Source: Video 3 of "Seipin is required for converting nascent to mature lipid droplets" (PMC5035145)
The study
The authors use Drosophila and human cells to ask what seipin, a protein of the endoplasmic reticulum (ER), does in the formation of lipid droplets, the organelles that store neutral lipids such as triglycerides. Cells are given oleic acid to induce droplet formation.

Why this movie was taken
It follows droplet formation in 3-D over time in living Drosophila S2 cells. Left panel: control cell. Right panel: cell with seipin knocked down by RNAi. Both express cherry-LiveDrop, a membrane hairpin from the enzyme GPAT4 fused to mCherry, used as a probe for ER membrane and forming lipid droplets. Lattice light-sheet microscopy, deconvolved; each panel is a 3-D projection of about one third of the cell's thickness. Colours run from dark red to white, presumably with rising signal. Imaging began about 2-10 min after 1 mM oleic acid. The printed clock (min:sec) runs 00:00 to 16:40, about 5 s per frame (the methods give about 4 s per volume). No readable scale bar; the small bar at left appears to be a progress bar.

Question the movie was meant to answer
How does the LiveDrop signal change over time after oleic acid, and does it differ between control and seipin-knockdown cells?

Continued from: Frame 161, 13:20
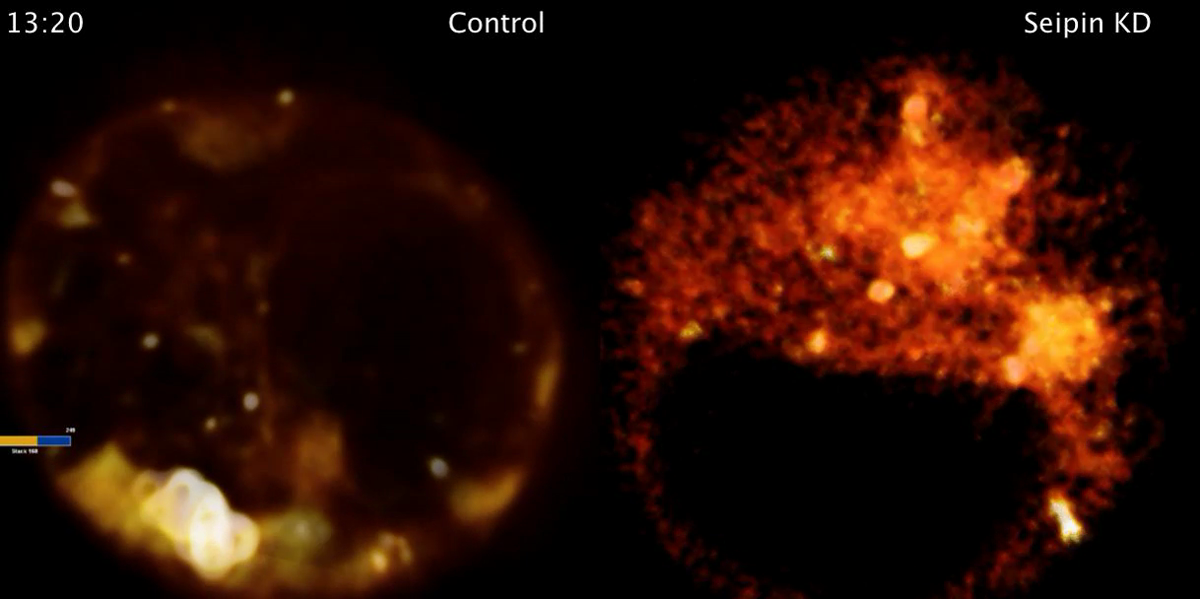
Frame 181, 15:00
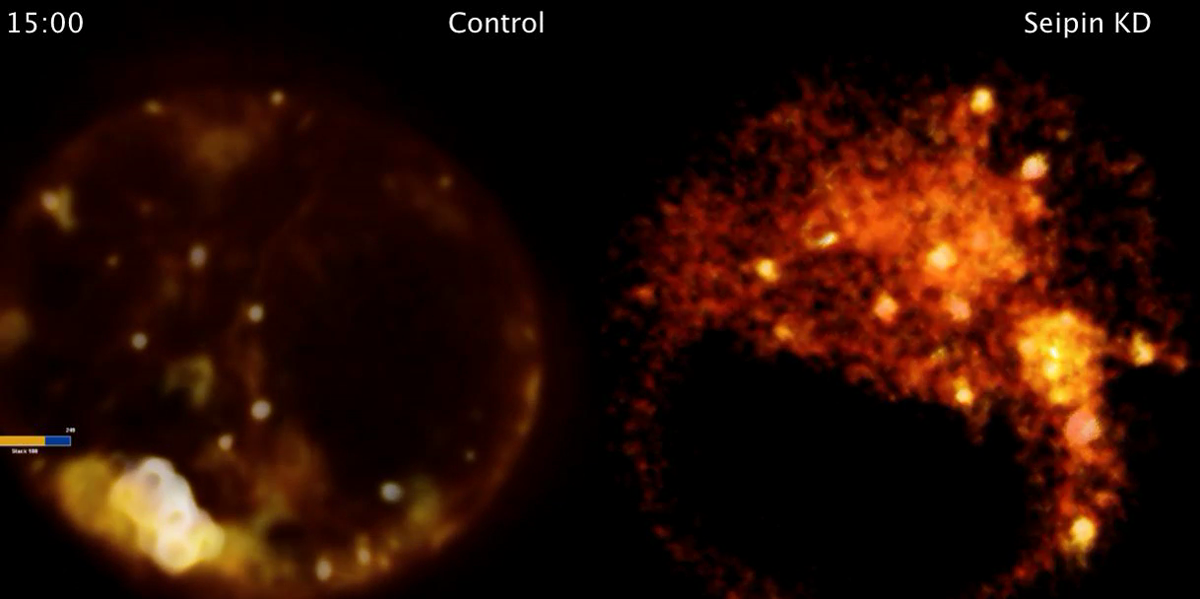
The control cell adds to its small set of lasting LiveDrop puncta, its clearest sign yet of new droplets loading probe. A very faint speck on the central ER strand strengthens from about 13:55, is distinct by 14:25 and persists. That gradual rise at one site fits a nascent droplet gaining surface, though slow drift into the slab could mimic it. The older cytoplasmic, strand-associated and basal puncta remain small and separate. Another becomes clear in the cytoplasm by 15:00, and the bright cluster keeps its ring-like lobes.

The seipin-depleted cell holds about as many clear foci as before, mixing stable and transient ones. The round focus beneath the large structure persists, supporting a nascent droplet that has survived, as does a brighter one within that structure. A mid-cell speck opens into a bright ring by 13:35, then collapses to a thin sliver by 15:00, too changeable for simple droplet growth. Bodies beyond the structure fade and return. The irregular peripheral body dims to a speck and brightens again as a small spot. A larger round body, probably the edge body re-entering the slab, reappears beside the beaded patch from about 14:20, so these are two different bodies.

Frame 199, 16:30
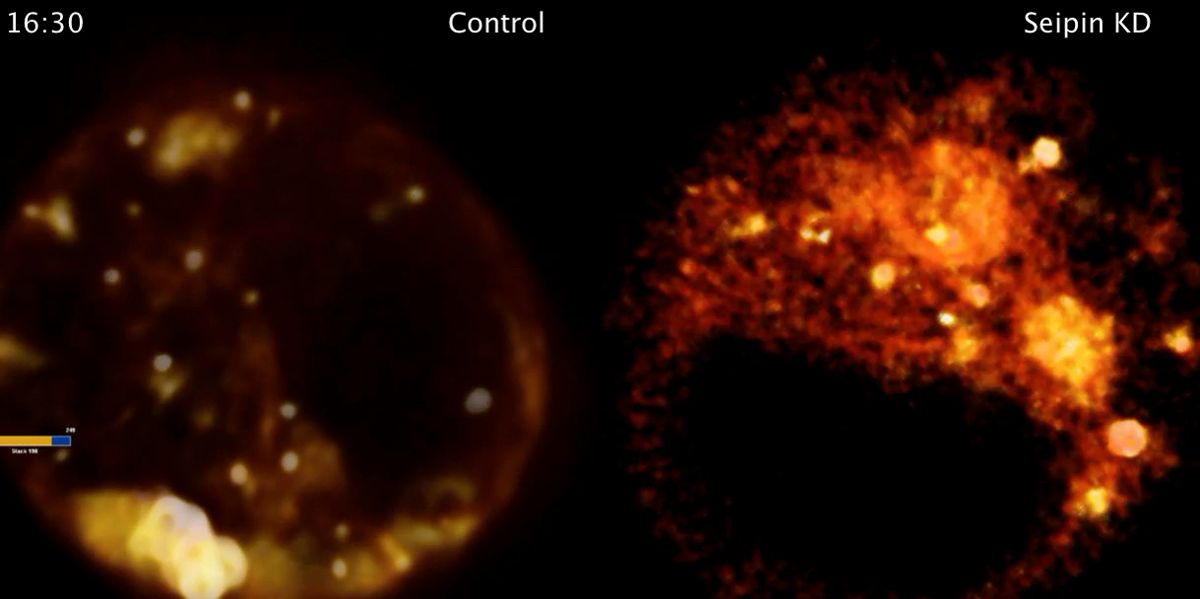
The control cell mostly keeps the droplets it has, and one now hints at growth. The lower strand-associated punctum is about a quarter wider and also brighter than at 13:10, though movement toward the middle of the slab could add to this. The other puncta in the cytoplasm and beside the basal ER stay small and separate, and another joins at the strand's base by 15:45 and persists. The upper strand punctum dims after 15:15, from probe loss or leaving the slab. Two bright bodies from the basal edge move toward the periphery, touch by 15:45 and show two lobes again by 16:10, so touching is likelier than fusion; one round body is in view at 16:30. ER patches at the edge gain LiveDrop, while the bright cluster keeps its ring-like lobes.

The seipin-depleted cell's bodies remain mixed in size and behaviour. The edge body beside the beaded patch vanishes at 15:30 and is back, larger and farther out, by 15:45. That is too fast for droplet growth, so it probably crossed the slab. The patch stays packed with small foci, consistent with tiny droplets that cluster without visibly merging. The foci within and beneath the large structure persist, strengthening the nascent-droplet reading. The mid-cell body reopens as a ring, thickens, then breaks into pieces by 16:30, so folded membrane remains likely.

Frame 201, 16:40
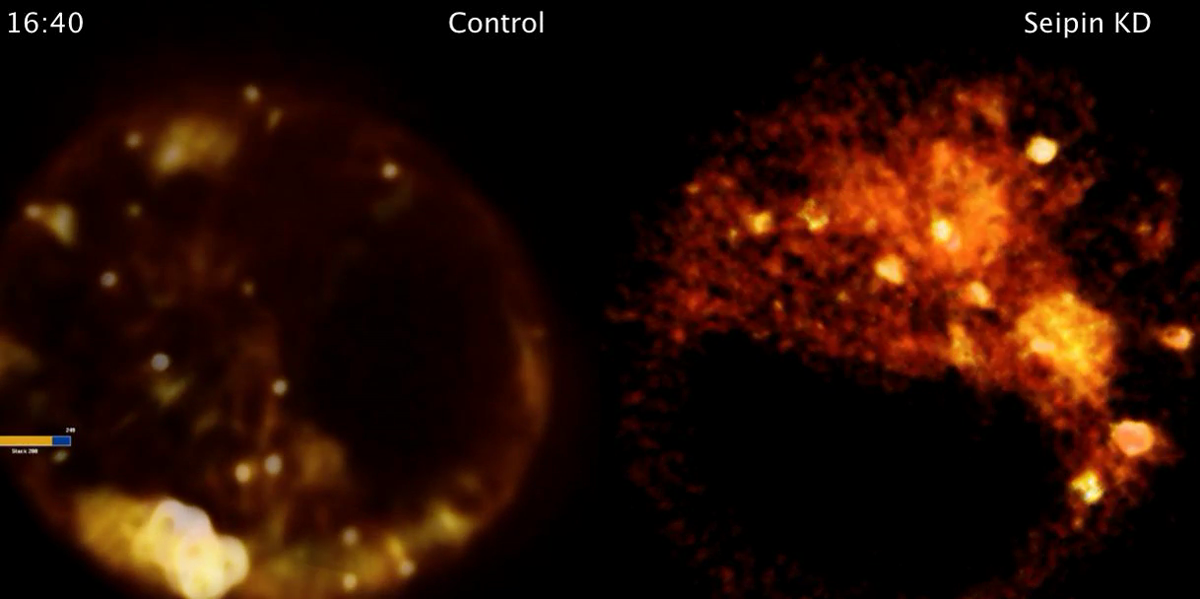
Ten seconds is too short for measurable droplet growth, so the changes here mostly show how mobile the droplets and ER are. In the control cell, the peripheral body is almost gone by 16:35 and a cytoplasmic punctum vanishes with it, most likely by leaving the slab. The strand-associated punctum dims, then returns slightly displaced, while two puncta near the basal ER draw closer but stay separate. The bright cluster keeps its ring-like lobes.

In the seipin-depleted cell, the mid-cell fragments regroup into a small ring and then an irregular clump, so folded membrane still fits best. The focus within the large structure strengthens beside a dimmer neighbour, while a compact nuclear-border spot vanishes by 16:40. The beaded patch remains clustered foci.

Over the whole movie, the control cell builds up clear, lasting puncta gradually. The seipin-depleted cell instead reaches many foci within minutes, then loses about half; most are brief or clustered and only a few last. Droplet initiation therefore probably continues without normal seipin, while stabilisation and growth are less reliable. That fits seipin stabilising ER-droplet junctions, although one cell per condition and a partial volume cannot prove it.

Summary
After oleic acid loading, ER enzymes make triglyceride, which collects between the bilayer leaflets and buds as droplets; seipin sits at ER-droplet junctions and appears to be needed for continued growth through them (known from other work, PMC9935593). LiveDrop marks both ER and droplet surface. At 00:00 the control cell shows ER, peripheral patches and one bright lobed cluster, probably pre-existing droplets. It has a few small, separate puncta by 05:45, more by 13:20 and about a dozen by 16:40, several brighter than the early ones. This fits successive initiation and steady probe loading. A late punctum on the central strand widens slightly, a first hint of growth. The cluster keeps its separate lobes without clear growth, though part of it leaves the field late.

In the knockdown cell, foci appear within two minutes and are most numerous at about 02:00-03:00. Clear foci then fall to about half by 13:20 while the ER signal stays level. Many last seconds, but a few last minutes: one on the nuclear border from 04:20 to about 13:00, and a round body beneath the large LiveDrop-rich structure from about 07:10 to the end. A faint patch beside the presumed nucleus becomes a ring (01:00), a beaded circle (05:45), then a packed patch (08:40 onward). The large structure is a sharp oval at 08:40 but has spread into surrounding ER by 13:20. By 16:40 compact bodies lie near it and along the periphery. Several bodies crossed the imaged slab, so not every arrival is a new droplet; the largest round ones were probably droplets present from the start.

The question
The movie answers partly. In the control cell, LiveDrop goes from ER and one cluster (00:00) to a growing set of discrete, well-spaced puncta (05:45, 08:40, 13:20, 16:40), from about one clear isolated punctum per frame in the first three minutes to about eleven in the last three. A whole-volume view of a control cell from the same study also shows puncta multiplying, so drift into the slab is unlikely to be the whole cause. In the knockdown cell, LiveDrop concentrates into many foci early, then their number falls. About a third of its detected foci belong to tracks lasting a minute or more, against half or more in the control cell. Many are clustered in the beaded patch (05:45 to 16:40), and larger round or irregular bodies accompany them, although the small foci are similar in width in both cells. So the two cells differ in when puncta appear and in how well they persist and space out, while initiation probably continues in both. This fits seipin helping nascent droplets become stable and grow. In another movie of the study with a neutral-lipid dye, many small LiveDrop foci in a knockdown cell look poor in dye while its large round bodies stain, so small foci here may hold little stored lipid. One cell each, a partial volume, unequal starting ER and possibly different display scaling prevent measuring formation or growth rates, and tracking breaks more easily in the crowded knockdown ER.

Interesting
1. The beaded patch in the knockdown cell, only a faintly mottled area at 00:00, fills in and stays packed with foci. It could be an ER region where tiny droplets accumulate, or ER wrapped around another organelle. Moderately sure it is clustered; unsure what it is. Test: correlative electron microscopy, with a neutral-lipid dye and an ER lumen marker.

2. The knockdown cell's large LiveDrop-rich structure loses its border between 08:40 and 13:20, while compact bodies gather within and beneath it, including the longest-followed focus there. It might be stacked ER that supplies membrane or probe to droplets. Low confidence, since a changed section would look similar. Test: whole-cell imaging with photoactivated LiveDrop inside the structure, with and without oleate.

3. The control cell's bright cluster shows no clear growth while new puncta multiply. Oleate may favour new sites, or older droplets may have weaker ER supply; full detachment is less likely, since droplets generally seem to keep ER contact (PMC9935593). Low to moderate confidence, because the cluster is near saturation and is partly cut off late. Test: pulse with fluorescent fatty acid, measure uptake in old and new droplets, and bleach LiveDrop on the cluster to test for ER connection.

